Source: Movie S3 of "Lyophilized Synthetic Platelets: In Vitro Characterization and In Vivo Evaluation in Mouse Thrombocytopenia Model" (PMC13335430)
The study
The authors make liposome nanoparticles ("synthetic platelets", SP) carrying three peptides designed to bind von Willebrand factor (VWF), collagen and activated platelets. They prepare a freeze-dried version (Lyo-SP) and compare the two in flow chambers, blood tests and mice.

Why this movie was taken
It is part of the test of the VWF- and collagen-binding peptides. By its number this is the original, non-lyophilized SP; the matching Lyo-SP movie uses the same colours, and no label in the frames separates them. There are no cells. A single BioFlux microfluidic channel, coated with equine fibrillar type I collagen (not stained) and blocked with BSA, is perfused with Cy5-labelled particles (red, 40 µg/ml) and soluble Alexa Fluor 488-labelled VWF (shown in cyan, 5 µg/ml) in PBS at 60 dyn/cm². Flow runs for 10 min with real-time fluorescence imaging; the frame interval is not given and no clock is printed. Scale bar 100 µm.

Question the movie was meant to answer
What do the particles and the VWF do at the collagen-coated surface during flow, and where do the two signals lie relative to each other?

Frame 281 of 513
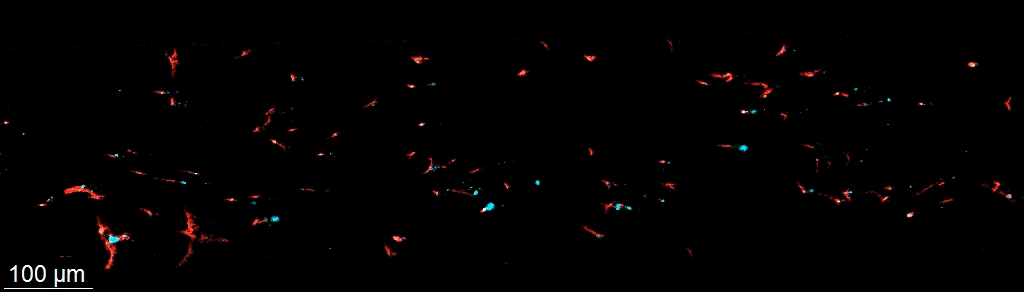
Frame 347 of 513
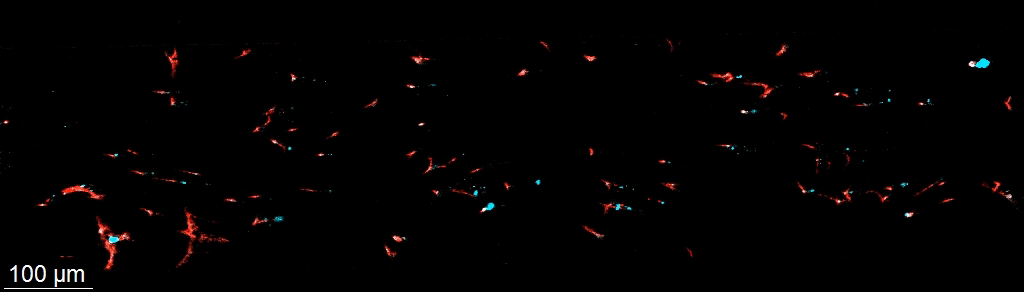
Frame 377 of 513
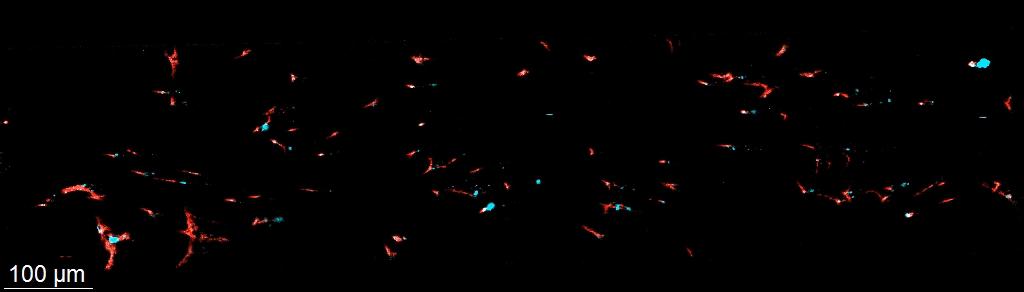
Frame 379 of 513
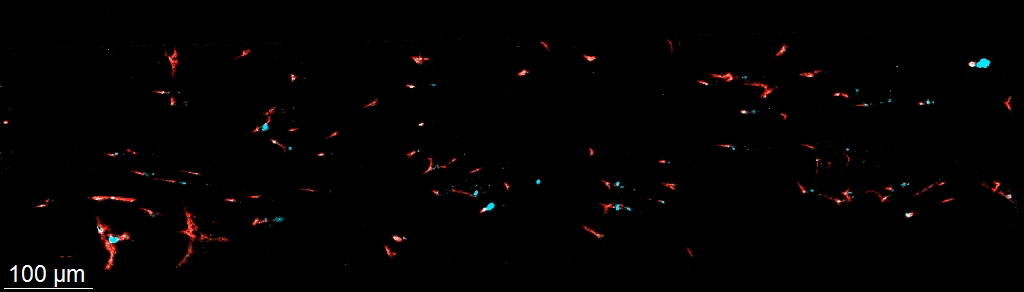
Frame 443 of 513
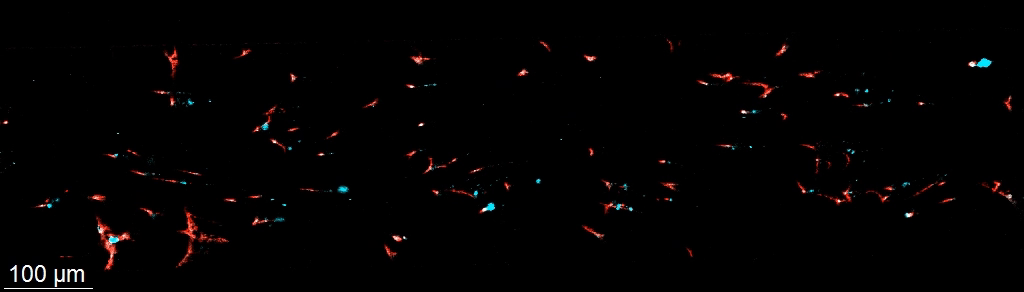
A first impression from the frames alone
When the arched band is pulled straight, the VWF beside it goes too, and no particles stay at its old wall site. Seen: small VWF dots lay along the outer side of the arch, partly off the particle signal, from about frame 35 to 377. At frame 379 the band lies straight and downstream. The dots have gone from their old places, no particle trail remains under the former arch, and a pale VWF-bearing spot sits about mid-band. Inference: this is an accidental anchoring test. VWF that looked merely adjacent was probably held by the movable structure (fibre, particles or both) rather than independently by the wall, and so were almost all the particles. This bears on whether VWF beside particles is bound to the same complex or to separate hidden collagen. The moving backbone may be collagen, but a cohesive VWF–particle strand is also possible.

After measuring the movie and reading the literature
Particle strand leaves wall, its VWF goes too
In one event in one movie, a curved strand of synthetic platelets about 45 µm long left its place on the channel wall while its downstream foot stayed; all 6 of the von Willebrand factor (VWF) spots in that area vanished from their places in the same image step, against 3 of 133 elsewhere, but no single spot could be followed to its new place.

Untested first: collagen is unstained here, no image falls inside the jump and no VWF dot can be followed through it, so the backbone, the cause of release and the bond holding the VWF are inference. This is one event.

The movement is real. Each acquisition is repeated for three video frames; the arch is last seen at 376 and the straight band first at 379. The rest of the field did not shift, defocus or change brightness.

All six VWF dots in the arch region were gone at 379, while 3 of 133 elsewhere disappeared. Five of the six had been steady over the four preceding acquisitions; the weakest flickered. In the unprocessed green and blue channels the measured sites fell to near zero. VWF was on the new band in the same image, about 76% of the earlier display sum, so a quarter is unaccounted for. One lost dot lay about 9 µm beyond the visible red. Most of the VWF was thus probably coupled to the moving structure rather than separately to the wall (about 80%), though some dots may have been washed off.

The reader's account of the wall site needs correction. The arch body emptied, but a foot at its downstream end stayed to the end of the movie (red 13,275 at 376, 12,543 at 379, 12,392 at 508). Whether the strand flipped over that foot or slid is not settled. The free part's red profile favours a flip (0.835 against 0.541), but averaged whole-band red (0.451 against 0.544) and whole-band VWF favour a slide, as does the rise of VWF over the foot. I put a flip at 65%. The reader also missed a second event: the band crept about 4 px and left at 418 with its VWF, the foot remaining.

In the Lyo-SP movie two curved strands also vanished whole in one step, but with almost no VWF. Loss as one body therefore repeats; VWF leaving with it does not (0 of 3 other movies). In the stained-collagen movie fibres are plentiful and none was seen to flip, though the detector was not validated there. The red tip grew upstream before release, which fits coating of a hidden fibre (about 65%) or a self-built strand.

The source passages and Fig. 3 report adhesion only; the pictures of S6-S8 were not seen. The nearest opened paper simulates VWF-platelet aggregates leaving a wall. Strands peeling in shear are ordinary (established knowledge); what remains is a useful caution that adjacent VWF and particles can be lost as one unit.

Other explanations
1. Particle-VWF strand without a collagen backbone, growing upstream. For: upstream growth of the red tip; S4 strands appeared and grew during flow and left whole; no fibre flip seen in S2. Against: an upstream-pointing strand needs a hold or guide; the S4 strands carried almost no VWF, so VWF is not shown to be needed; S2 is another field, magnification and sampling. About 25%.
2. Slide of the arch downstream, ending over or caught at the foot. For: foot VWF 402 to 1,771 at 379, then 2,133 to 872 at 415-418; averaged whole-band red 0.544 vs 0.451 and whole-band VWF 0.561 vs 0.539; lengths fit. Against: free-part red 0.835 vs 0.541 for a flip; the foot did not move. About 30% as geometry; coupling of VWF is the same under either.
3. VWF dots held by the wall and scraped or washed away by the moving strand. For: a quarter of the VWF signal is missing and no dot was tracked. Against: VWF is on the band at once. About 15% as the main account; possible for individual dots, including the upstream one.
4. Splice, drift, focus or display artefact. Below 1%.

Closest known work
PMC13335430 (source, opened): same movie; passages read report adhesion only. Nearest other paper opened: PMC12687593 (passages), simulations of VWF-platelet aggregates that leave the wall by lift when large; same: VWF and particles leave together as one body; differs: simulation, with red cells, no collagen strand, no persistent foot. PMC6696590 (opened, passages): VWF-A1 nanoparticles on collagen or collagen-VWF under flow; same class of assay, passages concern where particles stick. PMC5567343 (not opened, abstract): single-molecule VWF elongation. Eight searches of open titles and abstracts showed no paper on a collagen-coating strand moving with particles and VWF. What is left as new: one observed event of this kind.

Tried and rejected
Splice, drift, focus, brightness jump at 379: rejected. Dots leaving before the band: rejected for five of six; the sixth flickered but was present at 376. Ordinary turnover: rejected, 6/6 against 3/133. Red bleed-through: VWF unmixed by subtracting 0.30 of red, and the old-site test repeated on unprocessed green and blue. Template match of the final residue: 0.849 to the straight-band image and 0.621 to the arch image at zero shift, with a better arch match elsewhere (0.701 at -17,-9 px), so this test does not show that the foot is the original patch; that rests on its continuous position and intensity. VWF profile to decide flip against slide: not decisive. VWF co-removal in S4: not testable. Early crops in a check cut off the band and were not used for it.

